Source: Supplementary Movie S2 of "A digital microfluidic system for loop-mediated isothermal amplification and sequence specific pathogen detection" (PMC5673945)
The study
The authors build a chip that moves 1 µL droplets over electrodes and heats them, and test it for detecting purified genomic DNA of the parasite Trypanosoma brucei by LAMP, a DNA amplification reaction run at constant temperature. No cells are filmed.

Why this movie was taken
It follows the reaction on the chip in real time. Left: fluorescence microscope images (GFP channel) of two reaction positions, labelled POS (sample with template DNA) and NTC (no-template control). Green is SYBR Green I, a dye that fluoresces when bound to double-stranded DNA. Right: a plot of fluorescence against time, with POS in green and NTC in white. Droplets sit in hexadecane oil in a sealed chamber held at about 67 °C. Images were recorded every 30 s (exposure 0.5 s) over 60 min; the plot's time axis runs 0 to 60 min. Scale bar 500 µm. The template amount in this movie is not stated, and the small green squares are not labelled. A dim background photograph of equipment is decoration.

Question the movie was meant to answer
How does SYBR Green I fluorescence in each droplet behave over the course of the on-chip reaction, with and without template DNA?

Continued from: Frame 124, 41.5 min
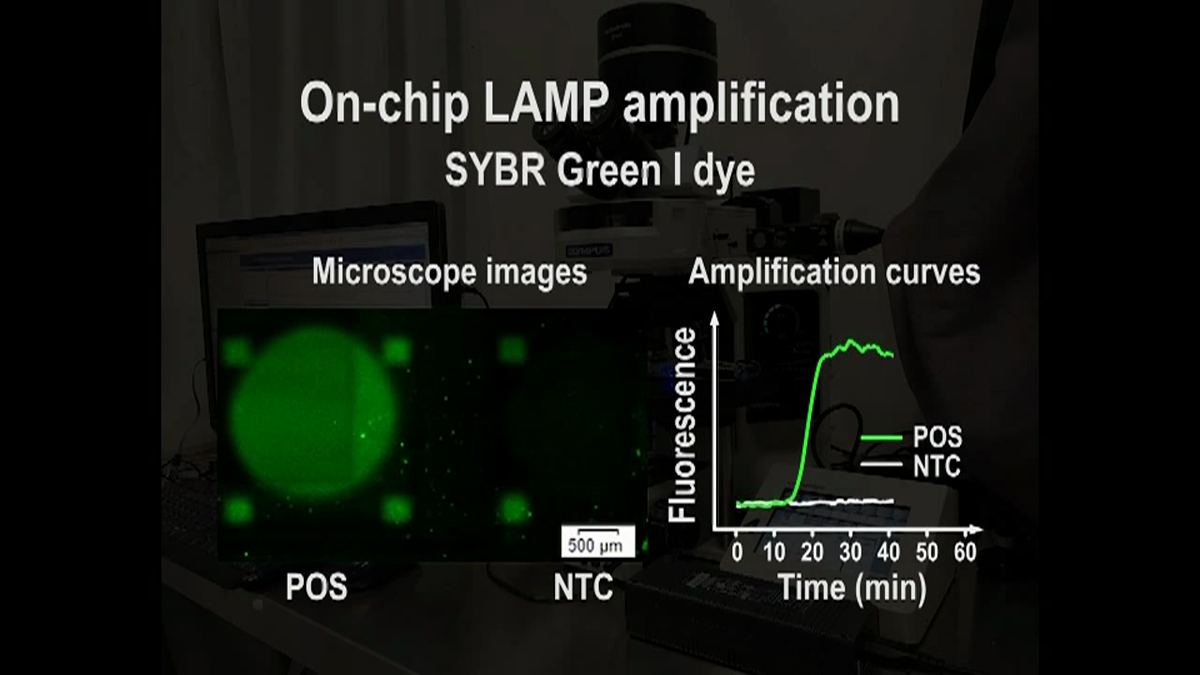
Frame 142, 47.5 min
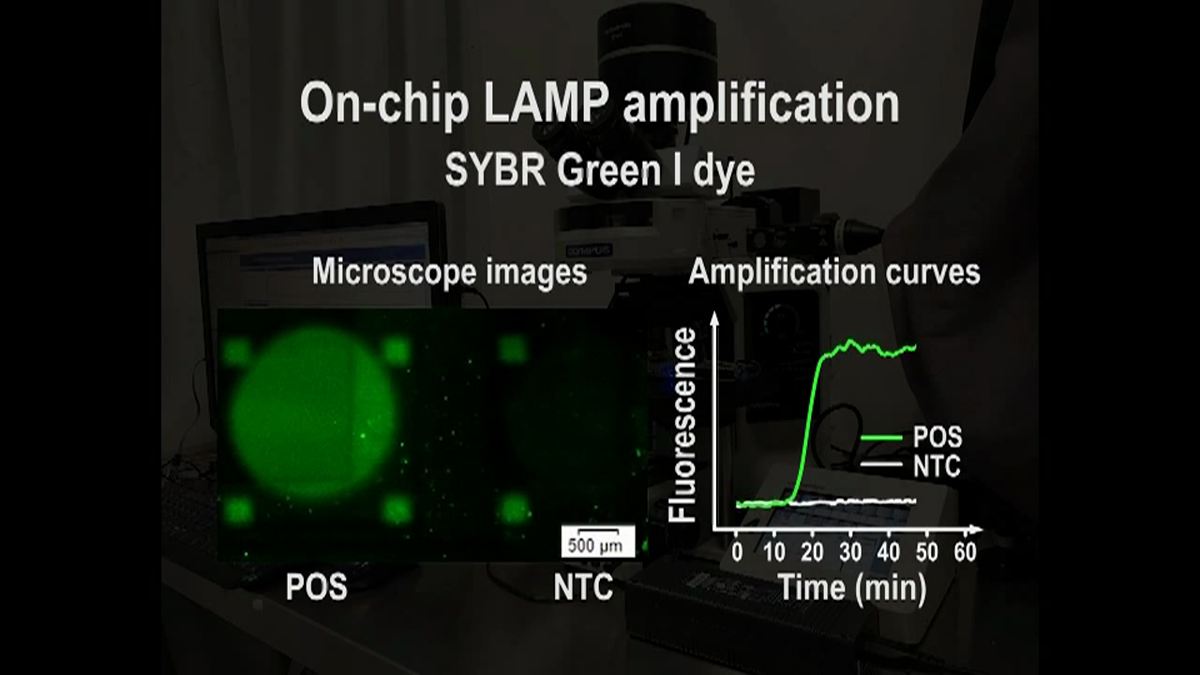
The POS reaction stays on its plateau, and its SYBR Green I signal recovers what it had just lost. The trace turns upward at about 42 minutes, climbs until about 44-45 minutes, and ends about 5% of the total rise higher, still slightly below the 30-minute peak.

This recovery is probably not renewed synthesis, because the corner squares brighten by about 7% over the same interval. It follows the same shared drift of lamp, focus or camera as the preceding dip. Relative to the squares, POS has lost nothing since it levelled off, so steady bleaching or DNA loss is minor at most. Inside the droplet the early tongue is now only about 8% ahead of the rest, as expected if products slowly spread by diffusion or weak flow.

The NTC trace remains flat about 33 minutes after POS began to rise. The droplet's faint outline brightens along with everything else, so no detectable duplex has formed without added template.

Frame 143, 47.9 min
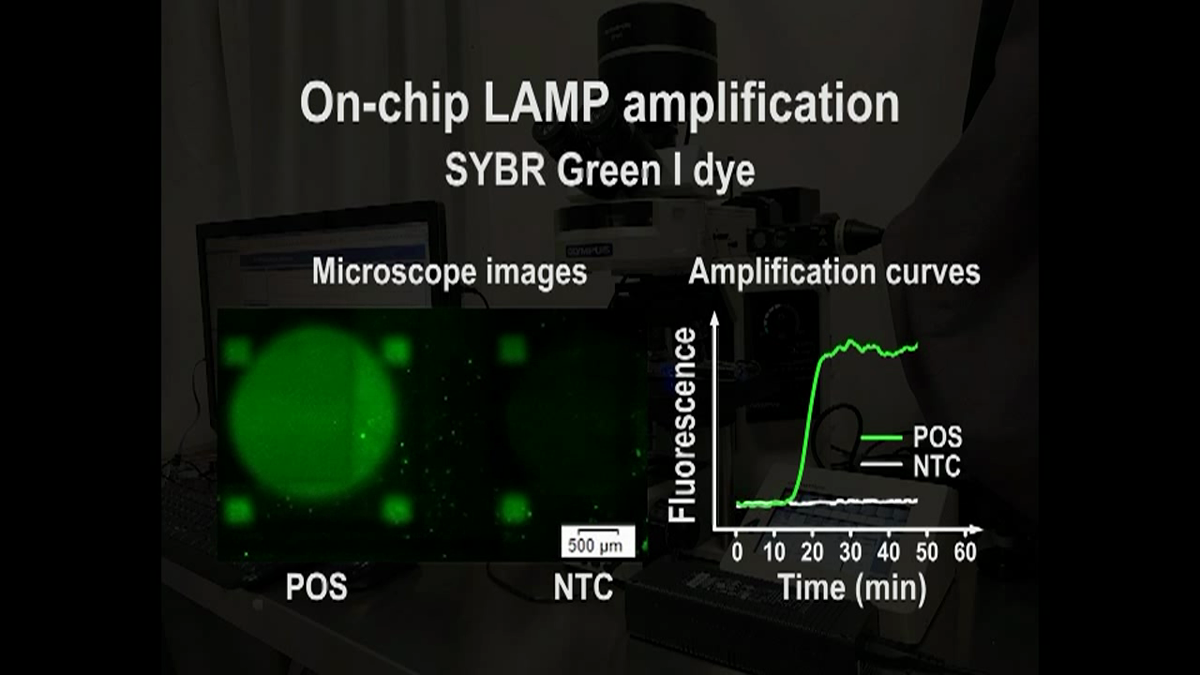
The POS reaction stays on its plateau, with no sustained change in duplex over these 24 seconds or so, about one camera exposure. Its SYBR Green I trace ends only about 1% of the total rise higher, well inside its earlier wobble and still below the 30-minute peak, and the whole droplet keeps its glow. The product therefore probably remains double-stranded and dye-bound.

In the images POS brightens by about 5%, but the corner squares gain about 4% and NTC and the oil brighten as well. A trickle of further synthesis would brighten POS alone, so this step is shared imaging variation.

NTC stays near its baseline on the plot, so primers and reagents without added template still show no detectable duplex.

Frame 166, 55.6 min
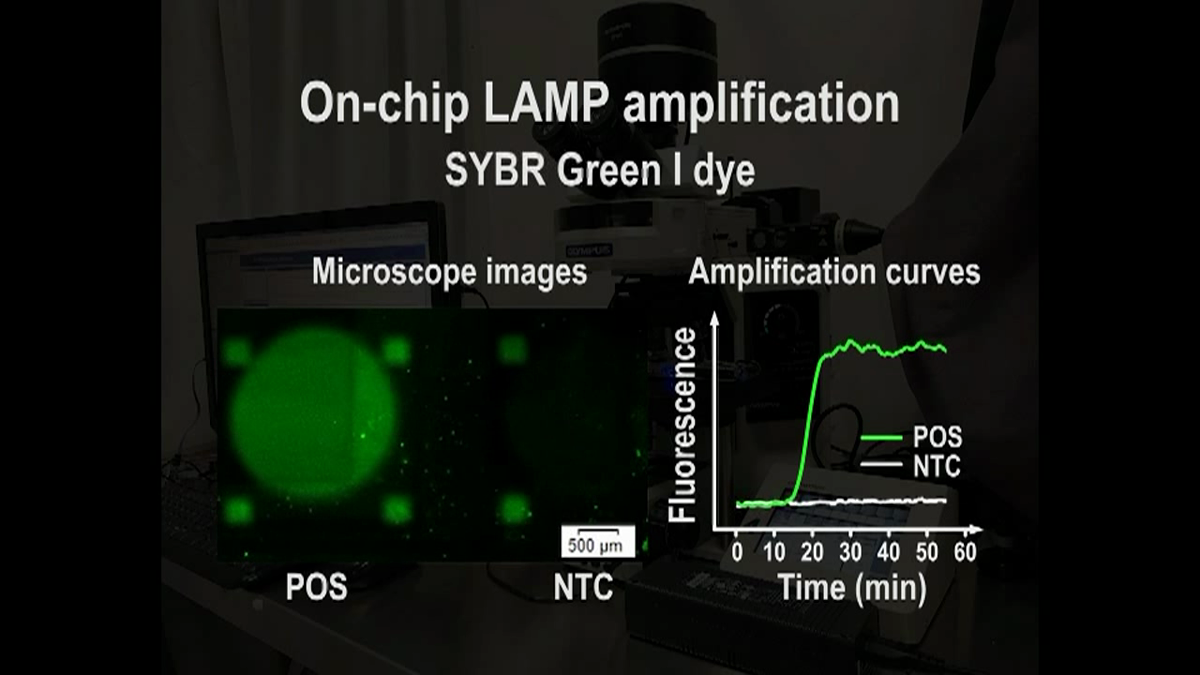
The POS reaction stays on its plateau, with no sustained gain or loss of duplex. Its SYBR Green I trace climbs to a small peak at about 48-49 minutes, roughly level with the 30-minute peak, then wobbles down to end about 3% of the total rise below where this interval began. The corner squares fall by about 6% over the interval, so this is mainly the shared imaging drift again. The early tongue is now within about 3-4% of the rest, so the droplet has become nearly uniform.

More than 30 minutes after levelling off, POS shows no loss relative to the squares and the whole droplet still glows. Steady bleaching or DNA breakdown is therefore minor at most, and the product probably remains double-stranded at about 67 °C.

NTC sits perhaps 1.5-2% of the POS rise above its own start. Its small peak comes at the same moment as the POS peak and sinks with it, so that bump is common drift rather than self-priming amplification. About 40 minutes after POS began to rise, there is still no convincing duplex without added template.

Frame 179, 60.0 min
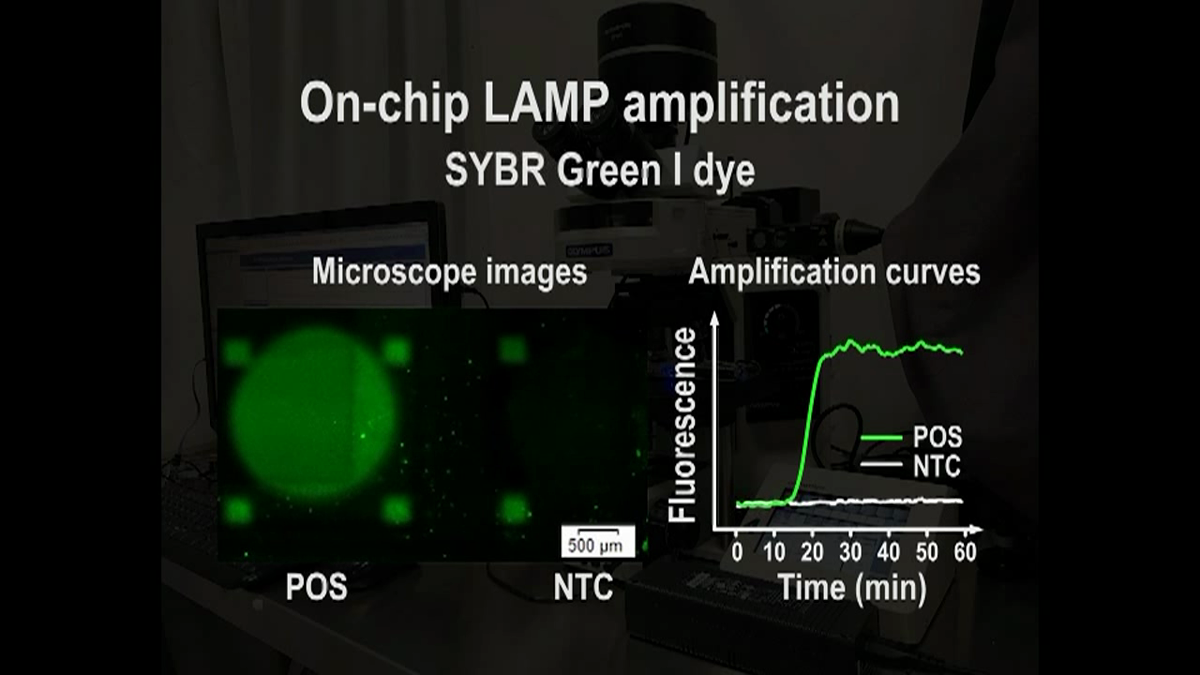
The POS reaction ends the hour on its plateau, with no sustained gain or loss of duplex. Its SYBR Green I signal slips by only about 1% of the total rise and stays just above the low near 40 minutes, a dip from which it recovered. The whole droplet still glows almost uniformly, so the product probably remains double-stranded. With the recording ending here, a real late decline cannot be excluded.

NTC finishes flat, and its slight creep has not continued, which supports background drift over delayed self-priming amplification.

Over the hour, then, duplex became detectable only with added template: a lag of about 13 minutes, a steep rise that began in one tongue of the droplet and followed in the rest, and levelling by about 24 minutes. The matched control makes template-dependent LAMP the best explanation. Still, one droplet of each kind cannot establish reproducibility or a false-positive rate, the dye cannot confirm trypanosome sequence, and the onset time cannot be converted to sensitivity without the template amount.

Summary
Each 1 µL droplet under hexadecane is a closed LAMP reaction at about 67 °C, and only POS holds *Trypanosoma brucei* DNA. In LAMP generally, a strand-displacing polymerase and several primers turn the target into looped intermediates that prime their own copying. SYBR Green I reports the resulting duplex, whatever its sequence.

In POS, duplex stayed undetectable for about 13 minutes, probably while early products multiplied below the dye background. The signal then rose first in a tongue reaching about 1 mm in from the edge facing away from NTC; at 16.2 minutes this zone had gained about three times as much as the rest. By 18.9 minutes the whole droplet was brightening along a steep, nearly straight climb. Accumulation slowed from about 20 minutes and levelled by about 24, probably because a reagent, the enzyme or free dye became limiting. The plateau then wobbled by about 8% of the rise until 60 minutes, with no sustained loss, while the droplet became nearly uniform. NTC stayed dark and essentially flat throughout, apart from a creep of about 1.5-2% of the POS rise.

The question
The movie answers this clearly for these two droplets. With template, SYBR Green I fluorescence follows a lag, a steep rise and a lasting plateau; without added template, it stays near baseline for the hour. At 0.0 minutes neither droplet shows amplification, at 18.9 POS is rising steeply beside a flat NTC, and from 33.0 to 60.0 POS holds its plateau while NTC remains dark. Template-dependent LAMP is the best explanation. This movie does not establish that the product is trypanosome sequence, how reproducible the result is, or how sensitive the assay is, because the dye is not sequence-specific, there is one droplet of each kind and the template amount is not stated. A companion movie of LAMP products shows molecular-beacon signal that melts away by about 65 °C in POS and none in NTC, which supports a specific product in this assay, though not necessarily in this run.

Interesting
First, POS amplifies unevenly. The early tongue hardly widens while the rest rises by itself, so a spreading front or strong mixing is unlikely. I am confident of the lead, but not of its cause: more template, earlier priming or a warmer patch. Repeating the run with pre-mixed droplets and a temperature-sensitive dye, imaged more often around onset, would test these.

Second, the POS rise becomes nearly straight before it bends over. Part of this shape comes from adding regions at different stages; limiting primers, saturated polymerase or scarce free dye may contribute. Fitting each region separately, varying enzyme, primers and dye, and measuring DNA yield at set times would distinguish them.

Third, most of the plateau wobble is probably not chemistry. The corner squares outside the droplets brighten and dim in step with POS, and relative to them POS loses nothing, so lamp, focus or camera drift is the likelier cause, with good confidence. The early tongue's excess does fade slowly, from about 1.3-fold at 22.9 minutes to a few percent by 55.6, probably as slower regions finish and products spread. Dividing by a reference square, and imaging a pre-made duplex droplet without polymerase, would test both.

